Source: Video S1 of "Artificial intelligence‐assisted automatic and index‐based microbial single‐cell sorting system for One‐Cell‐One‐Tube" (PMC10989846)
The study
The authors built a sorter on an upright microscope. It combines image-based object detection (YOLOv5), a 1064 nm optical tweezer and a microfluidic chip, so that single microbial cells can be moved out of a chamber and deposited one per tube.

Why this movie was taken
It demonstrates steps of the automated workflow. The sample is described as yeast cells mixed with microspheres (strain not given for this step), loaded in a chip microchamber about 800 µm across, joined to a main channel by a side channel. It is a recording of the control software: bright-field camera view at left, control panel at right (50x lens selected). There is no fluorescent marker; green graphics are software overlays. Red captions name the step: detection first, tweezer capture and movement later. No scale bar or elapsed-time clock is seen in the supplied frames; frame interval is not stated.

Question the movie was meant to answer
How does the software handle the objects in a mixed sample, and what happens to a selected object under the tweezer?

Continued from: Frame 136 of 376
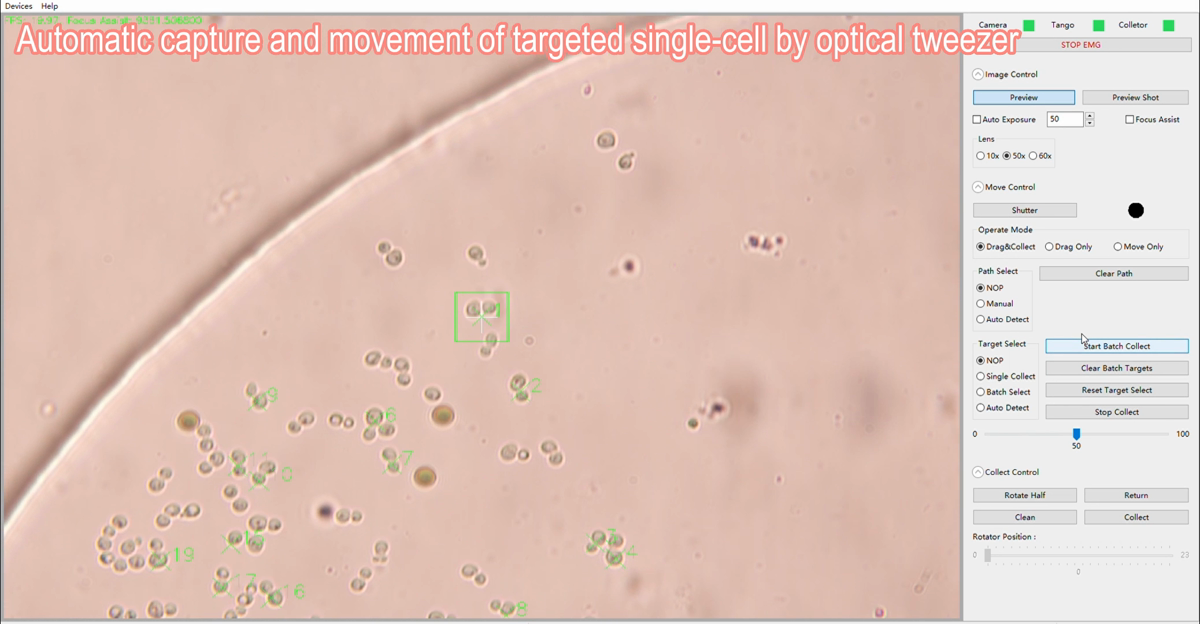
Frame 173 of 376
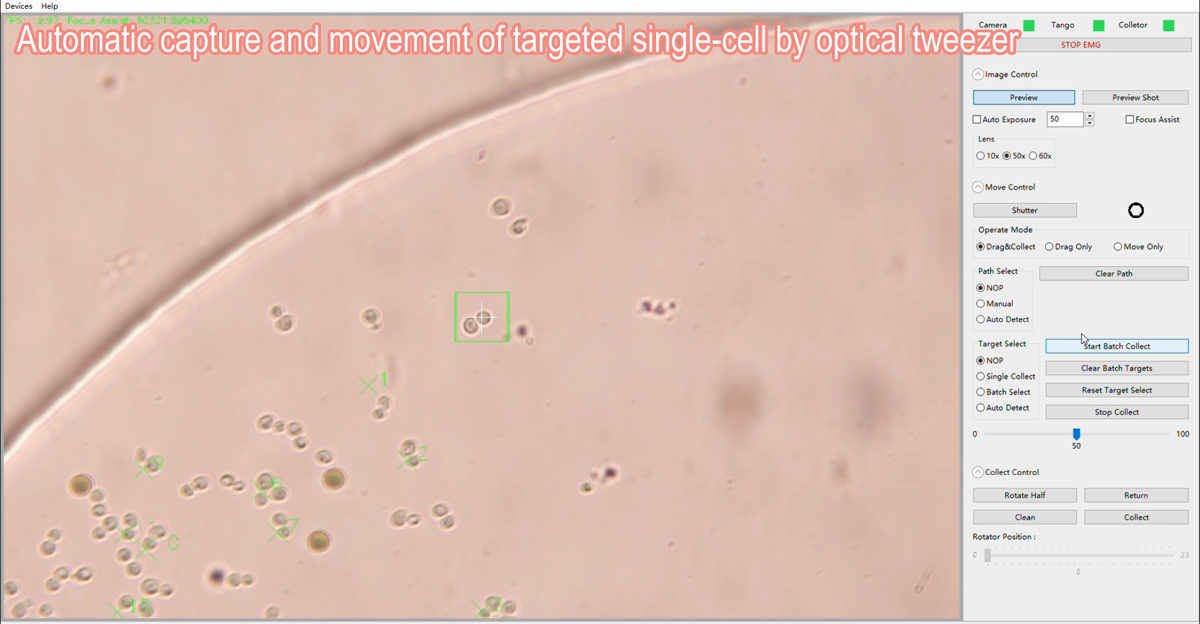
The first queued yeast doublet is now held by the optical trap, the first real capture in this movie. The shutter indicator switches to open while the chip is almost still. Neighbouring cells, beads and the chamber wall then move off together by about eight cell diameters, while the doublet stays in the central square. Its queue mark rides away with the chip, showing the site it left. Relative to the chamber, the doublet is being carried from the crowded population into emptier medium, so any adhesion to the floor was weak enough to break.

One cell sits on the crosshair and is probably the one gripped. Its partner has swung to trail on the side toward which the surrounding fluid moves, as expected if drag turns a tethered cell downstream. Their travelling together supports a physical link, such as a bud neck or wall adhesion, but the trap might also attract the partner. Either way, this "single-cell" target carries two cell bodies. Capture does not show viability.

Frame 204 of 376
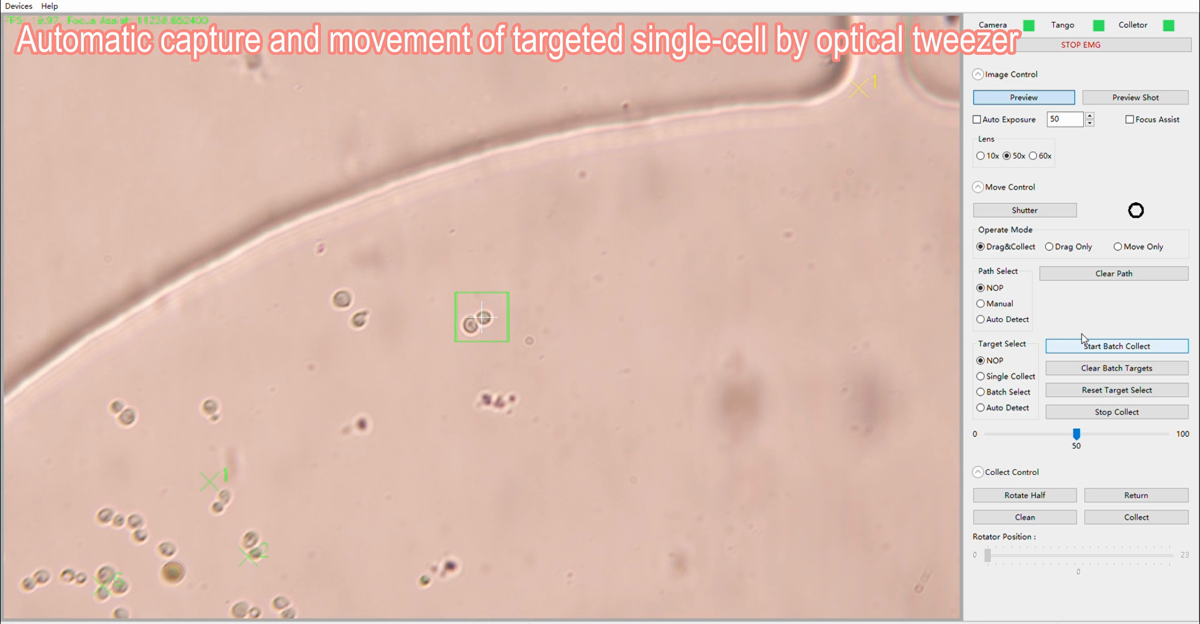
The trapped yeast doublet stays captured while the chip carries everything else past it by about ten cell diameters at a steady pace. Relative to the chamber, it is now some eighteen cell diameters from its original site. The side-channel mouth comes into view almost exactly along its line of travel, marked by what is probably a waypoint, so the doublet is apparently being taken to the exit.

The partner cell still trails straight downstream of the gripped one, without gap or tumbling. This steady alignment fits a tethered cell balanced between drag and its attachment, and strengthens the case for a link such as a bud neck or wall adhesion. Attraction by the trap remains possible.

A dark particle and an unqueued yeast pair pass within a few cell diameters without being drawn in, consistent with a trap that acts only near its focus. No budding or separation is visible, and the near-infrared exposure's effect on viability cannot be judged here.

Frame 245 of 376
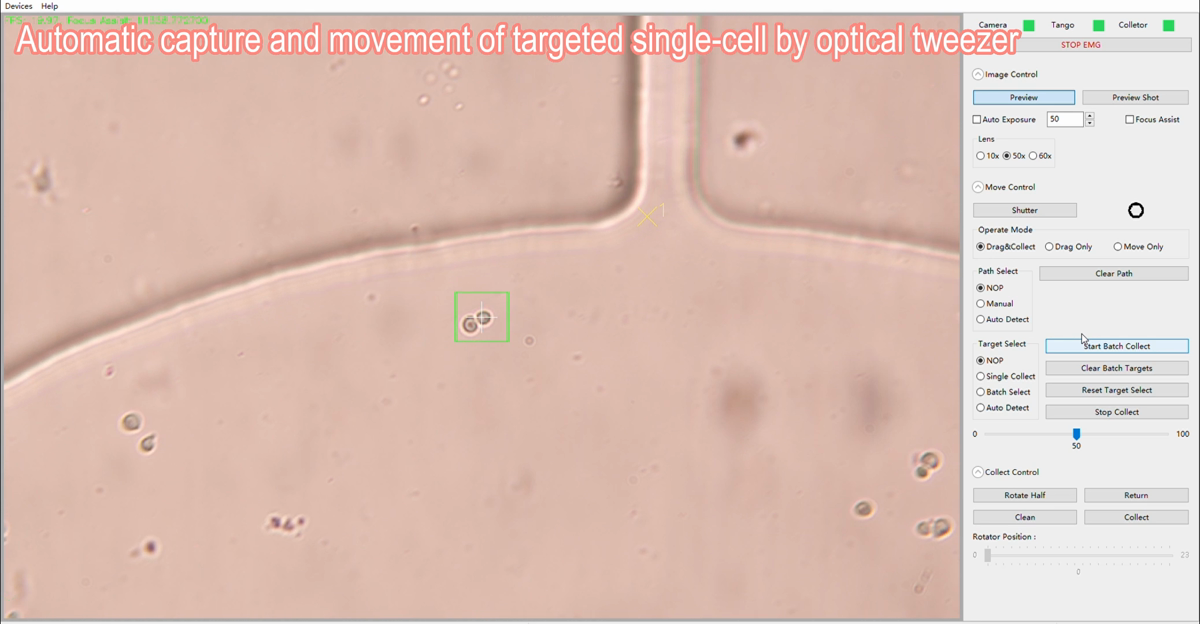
The trapped yeast doublet is still held and is being towed straight toward the chamber's exit. The chamber wall and the other yeast move past it together by about fifteen cell diameters at a steady pace. This puts the doublet over thirty cell diameters from where it was captured and about eleven from the waypoint just inside one corner of the side-channel mouth.

The partner cell keeps its downstream position and contact with the gripped cell over this longer pull. A cell merely attracted by the trap would probably be drawn toward the focus or lost to drag, so its steady place beside the gripped cell favours a bud neck or wall adhesion, though this remains unproven.

The crowded source population has left the view. Unqueued yeast stay with the chip, and none lies near the doublet or visibly in the mouth. This isolation lowers the risk of collecting a bystander, but the target itself still carries two cell bodies.

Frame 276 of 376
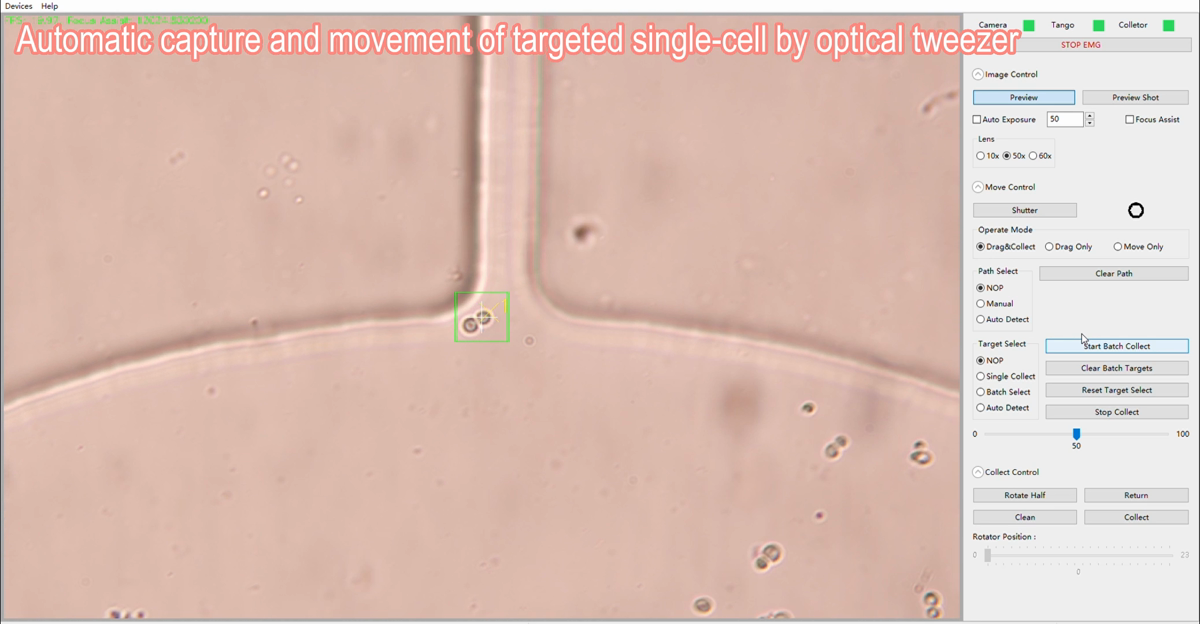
The trapped yeast doublet has reached the mouth of the side channel, still held and towed along the same straight line. The chamber wall and unqueued yeast pass it together at a steady pace by about eleven to twelve cell diameters. The waypoint now lies less than a cell diameter from the gripped cell, confirming it as the destination of this leg.

Close to a wall, a towed cell meets extra drag and could stick, yet the doublet passes the rounded corner without slowing, lagging or leaving the focus. The trap therefore still has force to spare at this speed.

The partner keeps contact and trails almost exactly opposite the direction of travel, as drag on a tethered cell predicts. The straight path cannot fully separate this from an orientation fixed by the trap. A turn into the channel would test it, because a drag-aligned partner should swing to a new trailing side.

No bystander yeast is visible in the channel, and no budding or separation is seen.

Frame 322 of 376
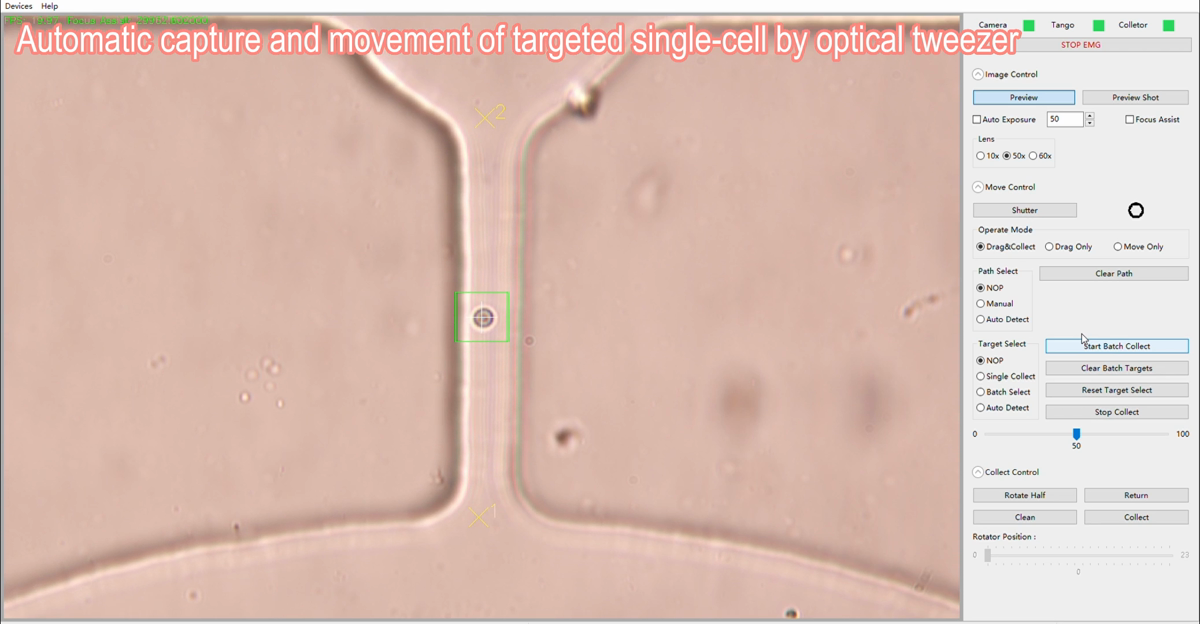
The trapped yeast doublet has turned into the side channel and is about halfway along it, with some twelve cell diameters left to the second waypoint, where the channel flares, probably into the main channel. The chip pauses for a few frames at the first waypoint, and the partner keeps its diagonal place behind the gripped cell. Only when towing resumes in the new direction does it swing, within about eight frames, to trail directly behind. Drag therefore sets the partner's direction, rather than the trap fixing it.

Along the channel the doublet then trails at full length for over twenty frames before it collapses abruptly. The partner blurs and draws in toward the gripped cell over about two frames, and in the next a single round, broader, bright-rimmed outline sits on the crosshair and persists. The doublet has probably tipped upright, stacking both cells along the beam; a yeast with an attached daughter has been seen to align this way in optical tweezers (PMC6187562). The towing speed does not drop, so weaker drag is not an obvious trigger. Loss of the partner is less likely, because it moves inward against the drag and no cell is seen left behind in the channel.

Stacking would be possible for joined or merely touching cells, so earlier support for a bud neck is weaker. One visible outline does not establish a single cell.

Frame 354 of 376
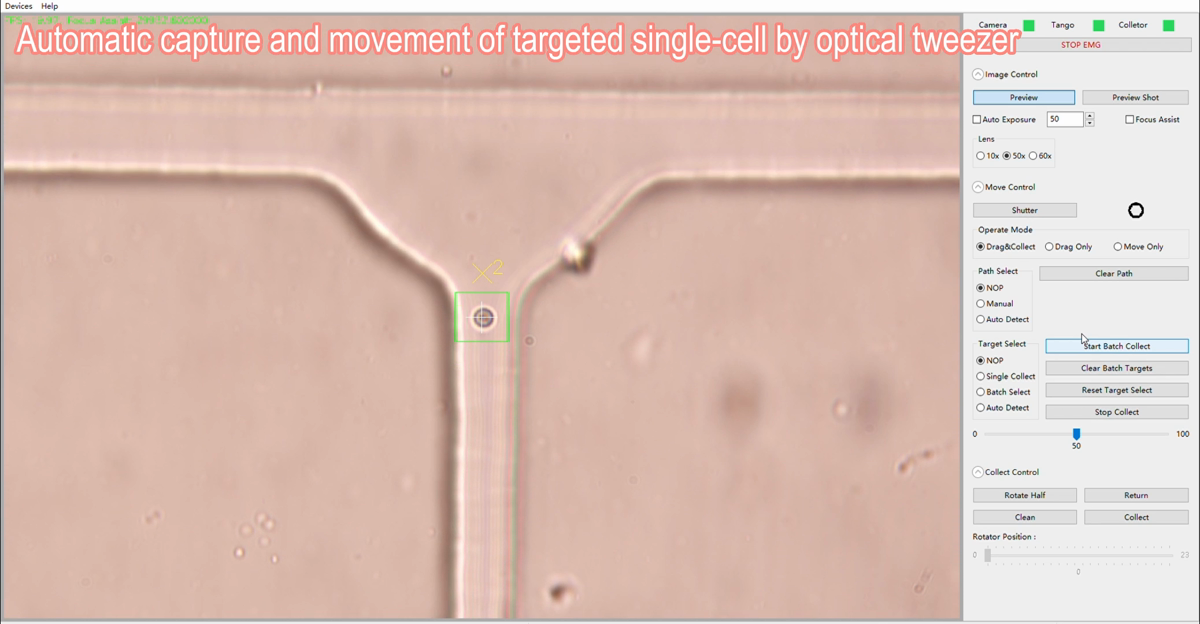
The trapped yeast target is still held and has been towed almost to the end of the side channel. The walls pass it at a steady pace by about nine cell diameters, leaving fewer than three to the second waypoint. The main channel's far wall is now in view, confirming the junction suspected earlier.

The target keeps one round, bright-rimmed outline on the crosshair, and no partner swings back out to trail it. Towing drag would tend to lay a loosely tethered partner downstream, so this persistence suggests a stable upright stack, with both cells probably drawn along the beam axis. No cell is seen left behind in the channel, but a partner lost out of focus cannot be excluded, so the number of cells remains unproven.

The target is not visibly pushed off the crosshair near the junction, so any flow there is too weak to overcome the trap. It has not been released, and no bystander yeast is visible beside it.

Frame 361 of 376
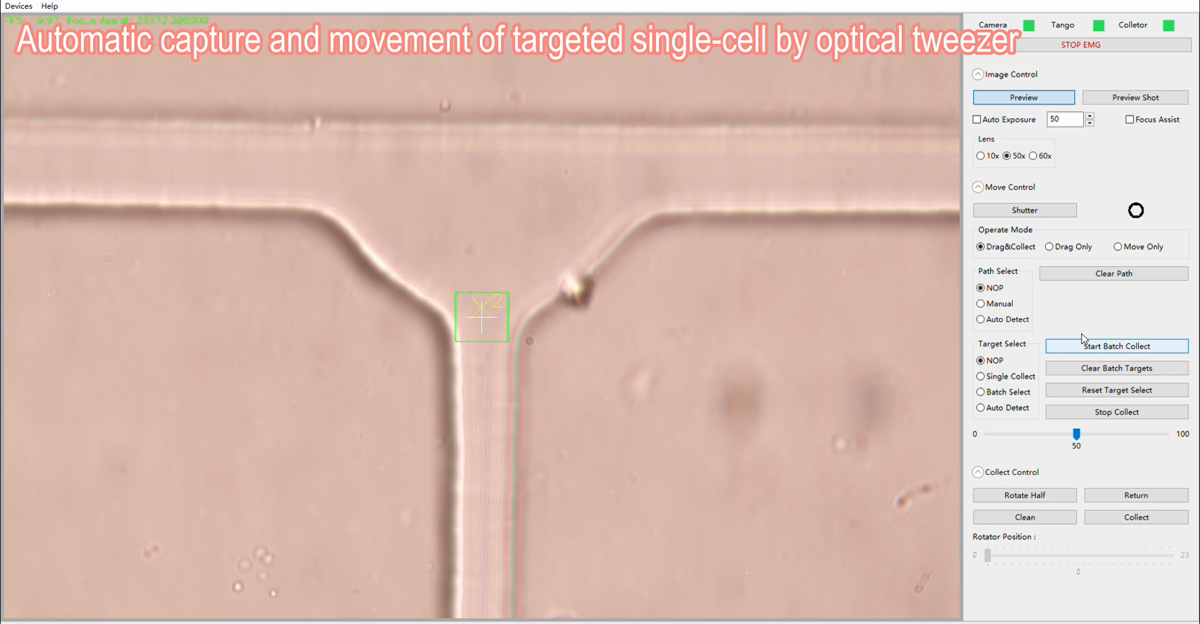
The trapped yeast target leaves the optical trap at the mouth of the main channel, probably swept away by flow. Its escape is brief but visible: over about three frames the target edges sideways along the axis of the main channel, by roughly a fifth of a cell diameter, toward the flare wall that carries the bright body. Its sharp ringed outline gives way to a dark blur that becomes lopsided and fades, and in the next frame it is gone, about one and a half cell diameters short of the waypoint. The sideways shift suggests a push from the main channel, and the blur suggests that the target also moved fast, changed height or tilted as it lost the focus. In other work a yeast with its daughter also falls out of a trap when drag exceeds the trapping force (PMC6187562).

The chip keeps advancing at the same step, so faster towing is not the cause, and the shutter indicator is unchanged, so this does not look like a programmed release. A burst cell should have left its wall behind, and a cell that merely slipped in still fluid should have drifted slowly off with the chip. Neither is seen in the side channel, flare or visible main channel, although escape far out of focus remains possible. Collection is not shown, and the cell number remains unresolved.

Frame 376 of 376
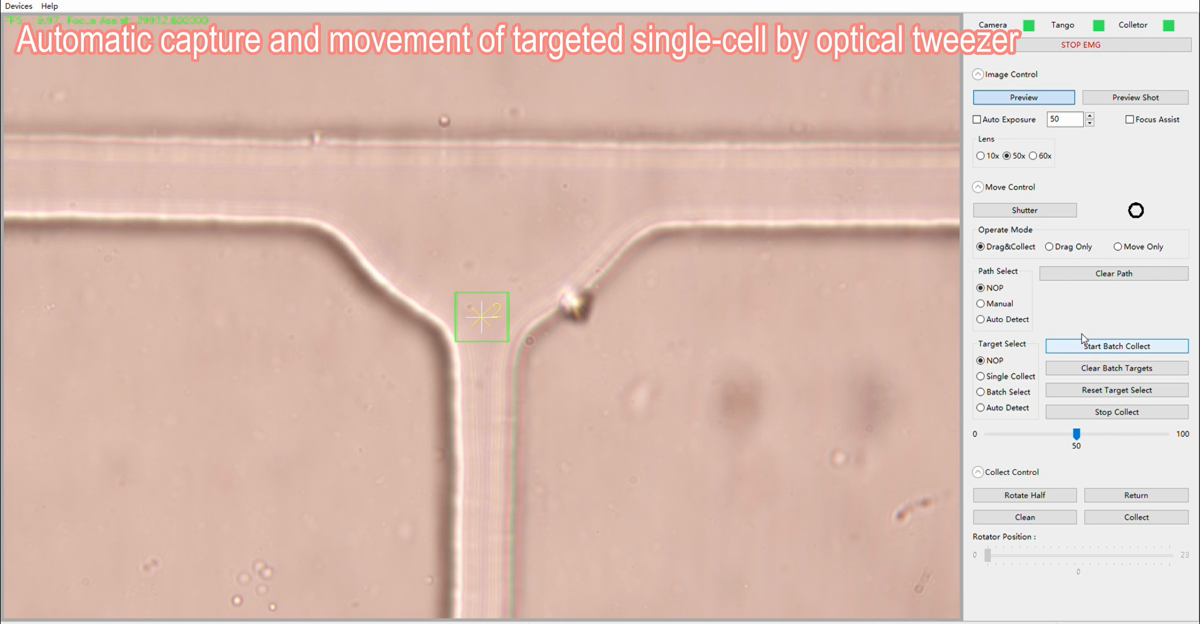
The trapped yeast target does not come back: the optical trap reaches the second waypoint empty. The channel walls advance by just under one more cell diameter, slow down and stop with the waypoint on the crosshair, so the stage finishes its stored path even though the cell has gone. The movement therefore gives no sign of checking that the trap is occupied.

No yeast drifts through the side channel, the flare or the visible main channel. A cell that had merely slipped out in still fluid should have lingered nearby, so its continued absence favours removal by fast flow, although nothing visible traces that flow and escape out of focus remains possible. The bright body on the flare wall was there at the start and stays fixed to it, so it is probably stuck debris.

The workflow may rely on main-channel flow to take the cell, but the collector position stays at 0, so deposition is not shown. Cell number and viability remain unknown.

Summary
Budding yeast and microspheres rest in nearly still fluid, while a detection model boxes them by appearance and a near-infrared trap can grip a refractive body near its focus. Frames 1–41 show no visible growth, separation or drift. Boxes appear by frame 11, and a fresh pass at frame 41 changes labels on unchanged objects. Between frames 41 and 87, the model makes a further pass, queue numbers appear and the chip starts to move, carrying cells, beads and wall together. The first queued target, a doublet of similar-sized yeast, reaches the central square by frame 136. The chip then stops, the shutter indicator opens at frame 141, and from frame 152 the doublet stays on the crosshair while its neighbours move away. One cell is probably gripped and its partner trails by drag. The doublet reaches the side-channel mouth at frame 276, and the partner swings behind as the heading changes. Over frames 313–315 it collapses to one outline, probably because the two cells are stacked along the beam. The target edges sideways, blurs and is gone by frame 359 near the main channel, probably swept away by flow, and the trap ends empty at frame 376.

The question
The movie answers partly. Handling of the mixture is shown, but discrimination is imperfect: frames 11, 41 and 87 show some spheres called "ball", others called "yeast", and some objects missed. Frame 94 shows queue marks on two microspheres. The fate of one selected target is clear up to the junction: it is captured before frame 173, towed out of the population (frames 204–276) and carried along the side channel (frames 322–354). Frame 276 shows two cell bodies, so this is not evidently single-cell capture. The target disappears at frame 359, about one and a half cell diameters short of the waypoint and with the shutter still open. Deposition in a tube, final cell number and viability are not shown, and only one target is followed.

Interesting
1. Many yeast sit as pairs, and the captured doublet stayed together through a long tow. Its partner held its bearing during a pause and swung only when towing resumed in a new direction (frames 276–290). This could mean an unfinished septum or wall adhesion after division. I am moderately sure of a physical link, less so of its type. Calcofluor and a membrane dye would show the septum and cytoplasmic continuity; mild sonication would separate loosely adhering cells.

2. The doublet collapsed to one broader outline within about two frames at constant towing speed (frames 313–315), probably because the trap turned it upright, as reported for a yeast with an attached daughter (PMC6187562). Confidence is moderate, since loss of the partner out of focus is possible. Focal stacks or a nuclear label would count the cells, and repeats at several laser powers and speeds would test the balance of optical torque and drag.

3. The doublet left the floor without visible resistance, suggesting weak adhesion. Confidence is low from one target. Measuring the minimum laser power that frees cells, across strains, growth phases and surface coatings, would test it.

